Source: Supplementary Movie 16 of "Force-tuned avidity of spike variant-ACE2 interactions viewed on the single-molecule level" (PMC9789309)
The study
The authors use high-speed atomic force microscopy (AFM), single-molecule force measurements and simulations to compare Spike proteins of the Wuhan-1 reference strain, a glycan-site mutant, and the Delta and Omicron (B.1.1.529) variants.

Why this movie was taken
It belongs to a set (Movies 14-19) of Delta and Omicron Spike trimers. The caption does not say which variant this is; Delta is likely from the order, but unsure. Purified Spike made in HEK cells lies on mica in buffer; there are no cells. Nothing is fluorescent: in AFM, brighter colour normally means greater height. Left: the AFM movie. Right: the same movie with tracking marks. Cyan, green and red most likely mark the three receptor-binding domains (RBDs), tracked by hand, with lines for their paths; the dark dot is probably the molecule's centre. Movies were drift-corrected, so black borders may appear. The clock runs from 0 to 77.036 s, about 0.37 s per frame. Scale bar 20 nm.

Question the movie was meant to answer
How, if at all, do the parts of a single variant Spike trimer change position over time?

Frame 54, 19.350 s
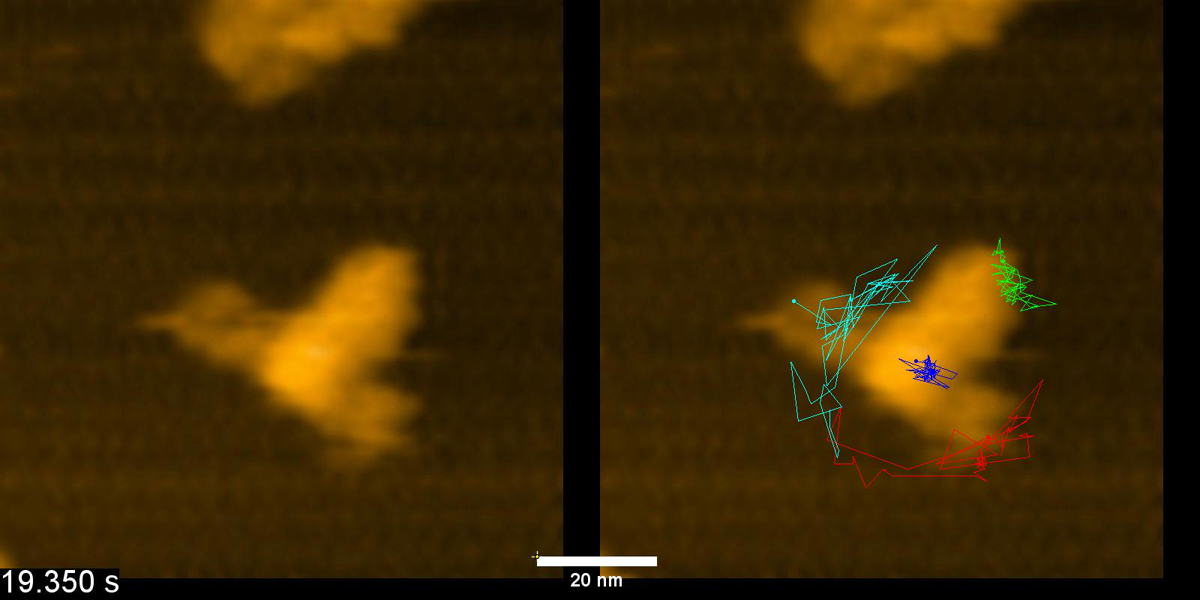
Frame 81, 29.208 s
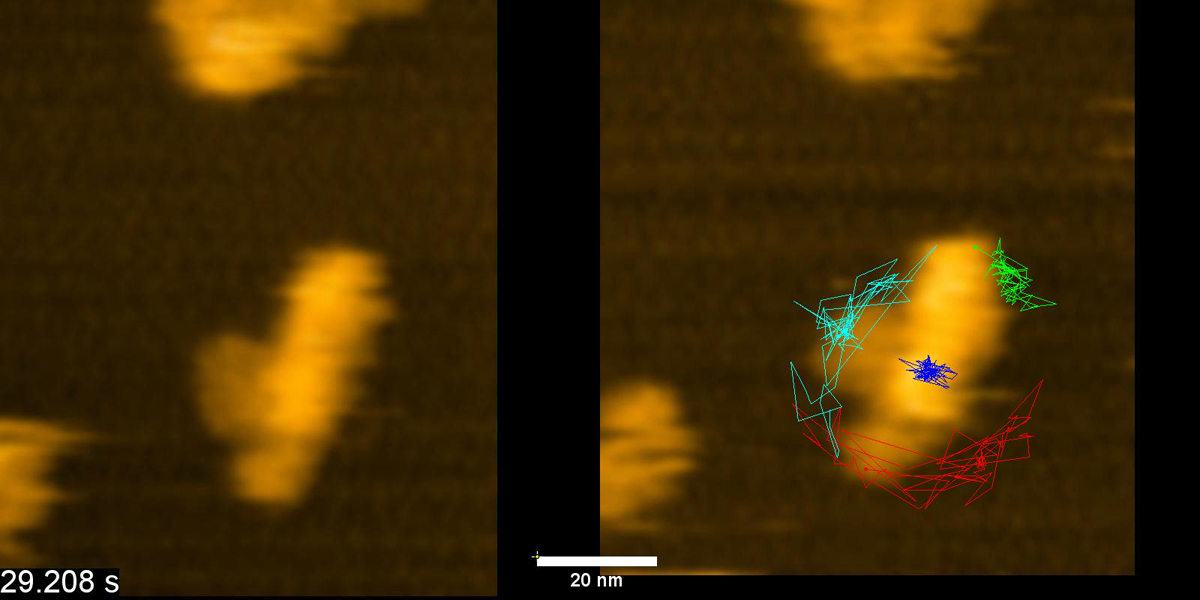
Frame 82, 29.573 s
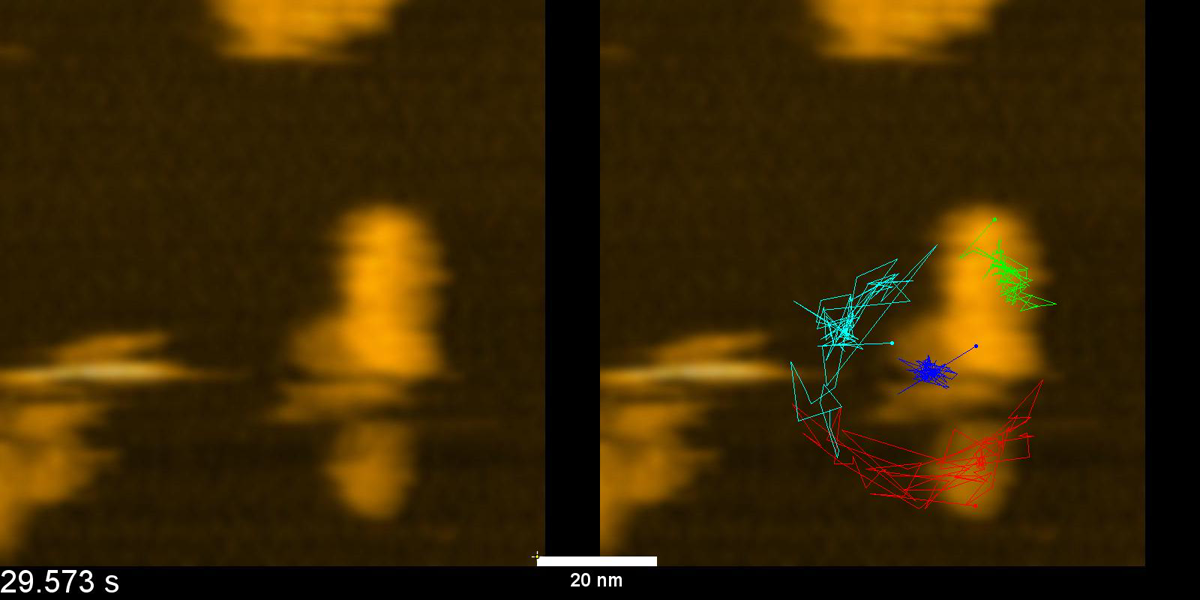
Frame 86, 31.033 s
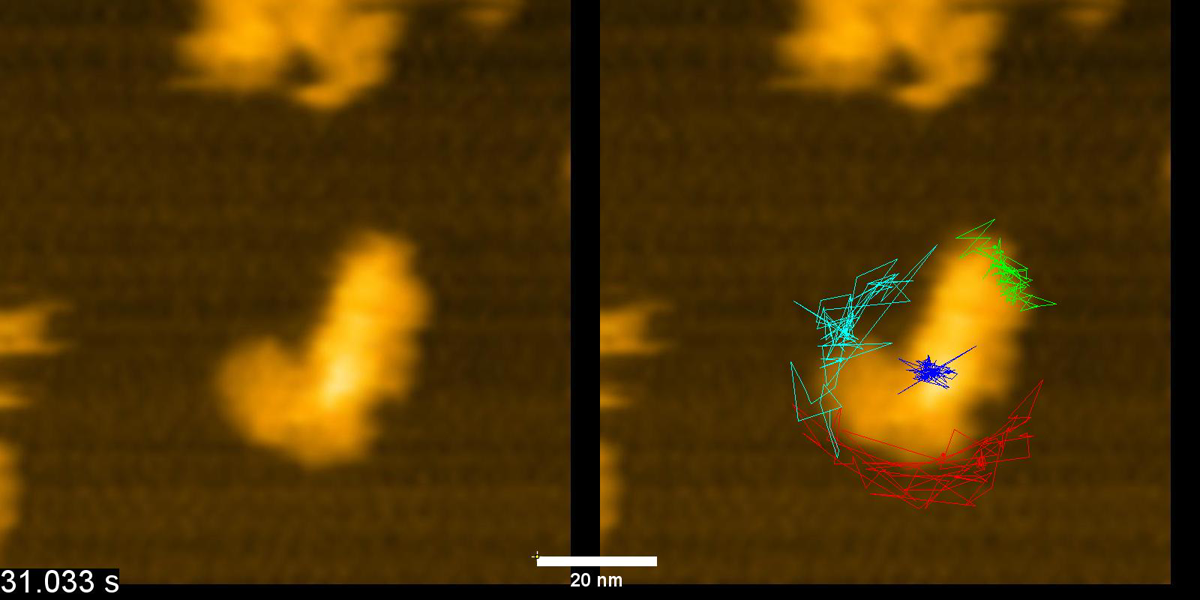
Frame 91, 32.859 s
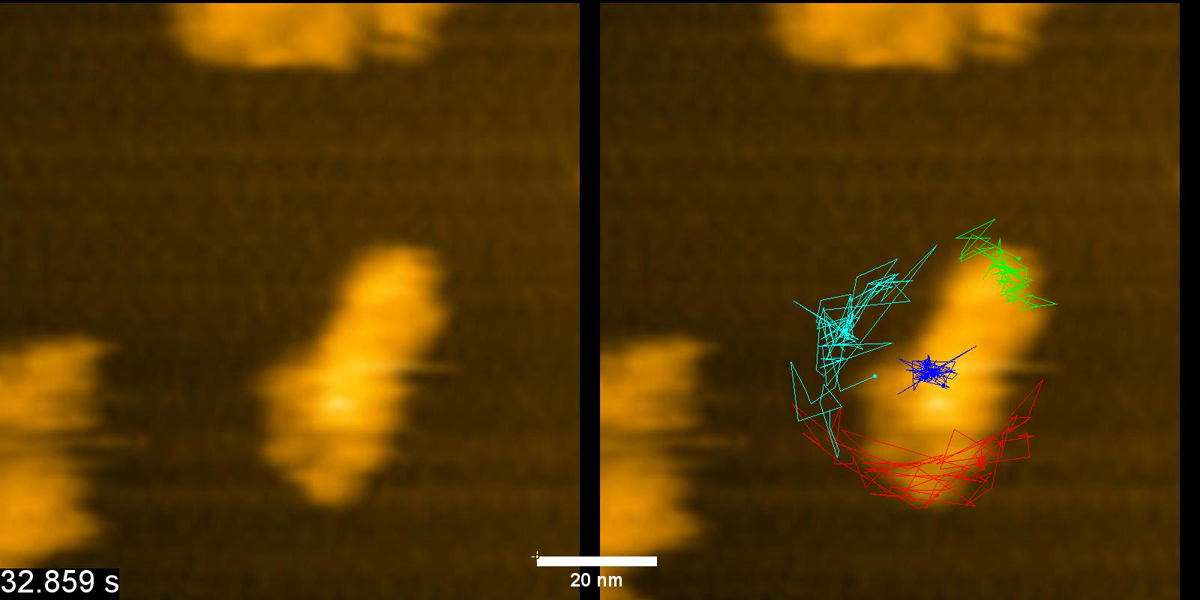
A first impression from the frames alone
The cyan arm's longest reaches tend to occur when the red arm is on the far side of the core. In the frames, the cyan arm stretches farthest at 19.35, 37.24 and 54.77 s (also at 33.2 s in the notes). Each time the red lobe lies on the side of the core away from it. When the red arm sits on the cyan side or in line with the rod (about 28-31, 39-41 and 45-50 s), the cyan arm is mostly a rounded lobe close to the core. The notes treat the arms as independent swingers that only crowd when they meet. This pattern instead suggests coupling: exclusion between bulky S1 heads, shared contacts with the core, or a core whose opening sets both arms. In other words, arm freedom in a trimer may depend on the neighbouring protomer. 67.2 s is an exception, because the cyan arm reaches out with the red arm near the rod axis. Only a handful of long reaches are sampled, so chance is possible.

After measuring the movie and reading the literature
Spike arm's long reaches: coupling not shown
In one virus Spike protein, 8 of one arm's 9 longest hand-marked reaches came while a second arm pointed away, but the second arm moves so slowly that chance can explain this, and other movies do not repeat it.

Does one arm of a Spike trimer stretch farther when its neighbour is on the other side of the core? The tests needed are: dependence in this movie against time-shifted tracks, the same in raw pixels, and repetition in other trimers. None gives secure support; the tail of the first leans toward the claim, and the last came out against it. Per-frame centring on the core could not be run.

What is seen: cyan makes brief reaches of 24-30 nm at 19.35, 33.2, 37.2 and about 54 s, against a median of 17.7 nm, each with red far away. Of nine marker reaches of at least 22 nm, eight occur with red on the far side, while 84 of 156 usable frames are far. So the first reader's description of the longest reaches is fair.

Whether this is more than chance is less clear. Red moves slowly (lag-1 autocorrelation 0.78), so far positions come in long spells. Shifting one track in time gives p=0.096 for the 8 of 9, and 0.067 for 5 of 6 in the stated window. Stricter cut-offs give 0.013-0.03, but 45 cut-off and data combinations were examined. In the raw left panel only 11 of 18 such reaches are far (p=0.30), though at 24 nm it is 7 of 8 (p=0.09). Frame 124, and raw frame 185, are long reaches with red near.

Across all frames there is no dependable relation: rho 0.20 (p=0.18) by markers, near zero in raw pixels. A 3 nm shift would have been found in 95% of trials and 2 nm in 78%. The converse claim, that cyan retracts when red is near, fails: medians are 17.1 and 18.2 nm.

In Movies 14, 15, 18 and 19 the longest reaches had wider separation in only 8 of 24 arm pairs. A raw-pixel version gave several positives that markers contradict; I suspect registration, unproved.

Two hazards affect any reading: in 43 of 212 frames the annotated panel is out of step, including cited frame 151, and in frames 63-65 a long cyan-side extension was hand-scored as red.

Chance timing is the best explanation, about 70%. A rare-extension effect in this one molecule stays possible, about 15%. No mechanism was tested. The paper pools reach, speed and angle and does not test arm-arm dependence. The nearest opened work relates mean extension to mean inter-arm distance between variants, which is a different result.

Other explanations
1) Neighbour-dependent rare extension (about 18%). For: 8 of 9 marker reaches >=22 nm, 5 of 5 >=24 nm. Against: raw 11 of 18 at 22 nm, f124 and raw f185 counterexamples, not repeated elsewhere.
2) Lobe identity or merging (about 8%). In f63 and f65 the hand marks give a lower-left extension of about 24 nm (raw about 30 nm in f65) to red, at 192-205 deg on the cyan side. Assigning it to cyan lowers f54-157 rho to 0.11 (p=0.33 by ordinary Spearman). Raw sector measurement does not use the marks and shows no correlation.
3) Tip drag on a loosely held arm (about 4% as sole cause). For: single-frame reaches and f54 tip streak. Against: f92, f103, f149 are solid lobes over many scan lines; authors saw no noticeable dragging. Drag by itself does not predict dependence on red.
A separate trap: cyan reach against red reach is negative (-0.15 to -0.39), as centre jitter would give for tips about 130 deg apart; this cause is inferred. Offsets across the rod axis are uncorrelated (0.09, p=0.33).

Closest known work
Nearest opened: PMC13528683 (passages), high-speed AFM of ten Spike variants by the same approach, centre-normalised RBD tracks; mean RBD extension correlates with mean inter-RBD distance across variants (R=0.88). Same: reach and neighbour distance measured on mica. Differs: between-variant means, partly geometric; no frame-by-frame dependence in the passages read. PMC13324612 (passages): cryo-EM cooperative RBD changes, ACE2-bound, ensemble, up/down rather than lateral reach. PMC8963877 (passages): smFRET of one labelled protomer; says each RBD can independently be up or down. PMC9789309 (source, opened). PMC9631587 and PMC10604015: abstracts only. Left as new: nothing established; only an untested idea that rare extensions depend on the neighbour.

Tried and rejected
First dot detectors locked onto dense track lines, replaced in a check and checked by eye on 18 frames; green and blue marks stayed poor late. A check used a wrong origin and was discarded. Blue marks were too faint for per-frame centring, so the test relative to a moving core could not be run with the authors' centre. Raw-pixel registration in other movies gave positives that favour the claim: Movie 14 cyan reach against red angle 0.46, Movie 15 0.59 and green against red 0.75, Movie 19 red reach against cyan angle 0.34 (p=0.014). Markers give -0.20, -0.01, 0.04 and -0.61 for the same pairs. I suspect a swinging arm drags the registered centre (also Movie 16 green against red angle 0.48), but did not prove it. A check measures the neighbour's angle from the arm's mean direction, a check actual separation, so the two are not identical. My earlier wording that cyan never exceeds 22 nm after f158 holds only for valid marker frames, not raw pixels. Movies 1-13 were not opened (limit of five).

